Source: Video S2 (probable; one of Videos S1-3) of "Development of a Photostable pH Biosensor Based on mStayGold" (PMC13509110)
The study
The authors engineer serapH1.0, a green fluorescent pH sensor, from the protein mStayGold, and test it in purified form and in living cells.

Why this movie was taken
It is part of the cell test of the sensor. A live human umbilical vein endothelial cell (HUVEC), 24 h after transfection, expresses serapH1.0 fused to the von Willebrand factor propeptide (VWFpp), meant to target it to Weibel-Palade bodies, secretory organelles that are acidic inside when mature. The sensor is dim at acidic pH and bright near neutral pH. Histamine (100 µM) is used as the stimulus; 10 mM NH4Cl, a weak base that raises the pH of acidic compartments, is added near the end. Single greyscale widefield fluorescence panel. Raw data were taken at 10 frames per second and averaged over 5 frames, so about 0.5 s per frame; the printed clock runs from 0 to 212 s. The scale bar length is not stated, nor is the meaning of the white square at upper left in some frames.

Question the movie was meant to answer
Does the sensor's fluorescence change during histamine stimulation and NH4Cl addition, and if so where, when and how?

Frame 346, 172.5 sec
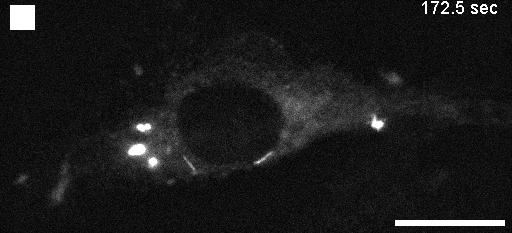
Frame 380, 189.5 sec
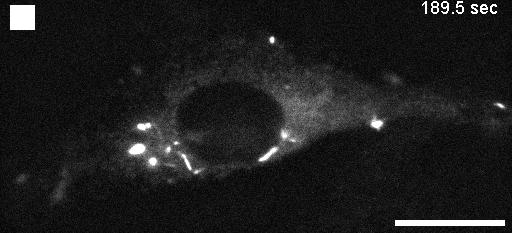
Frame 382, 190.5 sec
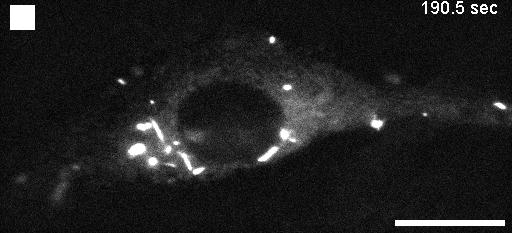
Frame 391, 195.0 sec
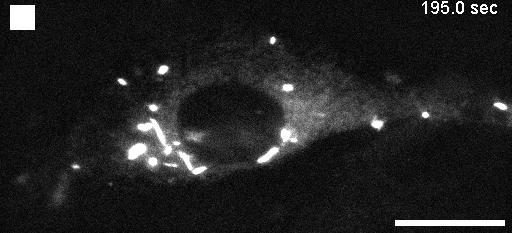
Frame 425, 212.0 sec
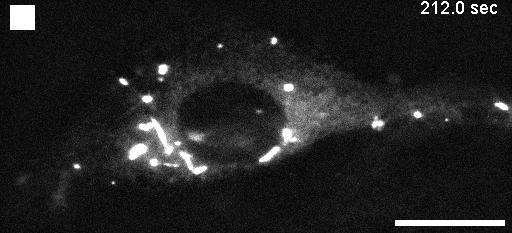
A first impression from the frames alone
Rods unmasked by NH4Cl stay rods for about 20 s, unlike the fused rod. Frames: several long rods brighten at 189-190.5 s and are still rod-shaped at 212 s, within a few rod lengths of a granule that rounded in about 1.5 s after lighting up at 71.0 s. Established: low pH holds VWF tubules together, and prolonged NH4Cl is reported to round these granules. Inference: fast collapse may need an open pore (water, ions, loss of calcium or membrane tension) as well as a pH rise, or 10 mM NH4Cl may leave the lumen below the pH at which tubules loosen. The shape difference also gives a way to tell fusion from neutralisation with this sensor.

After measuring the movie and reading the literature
Rods lit by ammonium stay rods for 22 seconds
In one cell, three of three storage rods lit up by a weak base stayed rod-shaped to the end of the film about 22 seconds later, whereas the one clear rod that fused with the cell surface became a plump oval within about 1.5 seconds; fast collapse on fusion and rounding after hours in the base are both already published.

What could not be tested comes first: lumen pH in these rods, their shape after 22 s, and fused rods in the other two movies. The cause is therefore inferred.

Weibel-Palade bodies are rods because acid and calcium hold von Willebrand factor in tubules. The reader noticed that rods lit by NH4Cl stay rods, unlike a rod that fused earlier. In the main movie this holds for 3 of 3 rods near the nucleus, against 1 fused rod. NH4Cl acts from frame 379. The right-hand rod is 21 x 5 px at frame 381 and 23 x 6 px at 212 s. The fused rod goes from 13 x 3.5 to 16 x 11.5 px in three frames and ends as a plump oval, ratio about 1.3. Two other measures left it more elongated, ratio about 2-3; I think their window and fit failed, but the final roundness depends on method. All objects saturate. A simulated rigid rod brightened about 14-fold never becomes as wide as the fused one, whereas it does reproduce the early fall in apparent ratio of the NH4Cl rods.

Two of the three rods were faintly visible before NH4Cl, and the source calls such rods probably immature. In the other movies 9 of 10 usable short rods kept their aspect ratio over 14-31 s and one fell by 18%. Those rods were picked for elongation seconds after onset, so they cannot exclude rounding in the first seconds.

The explanation is largely in print. The nearest paper, PMC4169479, reports that a fused granule remains a rod for only 30-200 ms and then collapses, probably through loss of shielding cations and water entry, and that pH 6.5 medium prevents this; complete rounding by NH4Cl used three hours. Rods surviving 22 s are therefore unsurprising. The open pore supplying ions and water is the existing model, not a new one.

The dose alternative is not excluded. The source's mean gains, 23.1 with NH4Cl against 11.4 on exocytosis, suggest a near-neutral lumen, but cargo loss, background, different granules and clipping weaken that. Shape as a sign separating fusion from neutralisation is reasonable for long rods within seconds, but was seen here in one fused rod and would fail for punctate granules.

The source text reports unmasking and brightness, not shape; Figure 5's image was unavailable. I rate this a real but largely expected observation.

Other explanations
(1) Dose: 10 mM NH4Cl leaves the lumen below the collapse pH (about 13%). For: fusion into pH 6.5 medium blocks the shape change; strong matrix buffering, 55 mM per pH unit (quoted). Against: mean gain 23.1 with NH4Cl versus 11.4 on exocytosis; with in-cell pKa 7.3 and nH 0.72 a 24-fold rise from pH 5.0 implies about pH 7.3-7.4 (my arithmetic; starting from pH 5.5 it exceeds the curve, so the estimate is shaky). Cargo loss on fusion, F0 near background, different granules and clipping here all limit this; not excluded.
(2) Maturity, depth or length: two of three rods were visible beforehand, probably the source's 'immature' rods, and are longer than the fused one (about 8% as main cause). Against: the newly unmasked upper-left rod (n=1) and short rods in other movies also stay elongated.
(3) Display artefact: saturation hides rounding (about 4%). For: ratios drop as objects brighten. Against: the same measure detects the fused collapse, and a rigid-rod simulation gives the mild thickening.

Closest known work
Nearest: PMC4169479 (opened). Same: HUVEC, propeptide cargo, rod-to-spheroid collapse 30-200 ms after pore opening, prevented at external pH 6.5, attributed to cation loss and water entry; 3 h NH4Cl gives complete rounding. Left as new: only that rods are still rods about 22 s after acute 10 mM NH4Cl (3 of 3, one cell); no such time course was found in the passages read. PMC3843139 (opened): cylinder-to-sphere change on exocytosis; 10 mM NH4Cl for 5 min to empty 5-HT; no NH4Cl shape data found in passages read. PMC9242466 (opened in passages): 40 mM NH4Cl for 3 h, bafilomycin for 2 h, refers to misshaped granules in NH4Cl-treated cells; no second-scale imaging found. PMC11771901 and PMC12222149 (opened in passages): bafilomycin unmasking; Ca2+ and pH needs of packing. PMC3214045: searched, no match. Erent 2007, Michaux 2006 and the earlier FRAP study are known only through citations and were not opened; they could contain the time course.

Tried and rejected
Object moments of the fused rod (ratio 1.9-2.6) discarded because the crop cut off its top. Clipped-capsule fit (fused ratio 2.4-3.1) discarded because residuals were 15-27 grey levels and amplitude is not recoverable under saturation. Both speak against near-roundness and are reported. The first simulation crashed partway and was rerun. Transverse widths of the upper-left rod at levels 80 and 120, and lengths of merged rods, are contaminated by neighbours and not used. Automatic detection of fusion events was swamped by drift, focus blur and passing haze; no count of fused rods in other movies is claimed, and that test was not completed. Per-rod fold change and lumen pH could not be measured because of clipping.

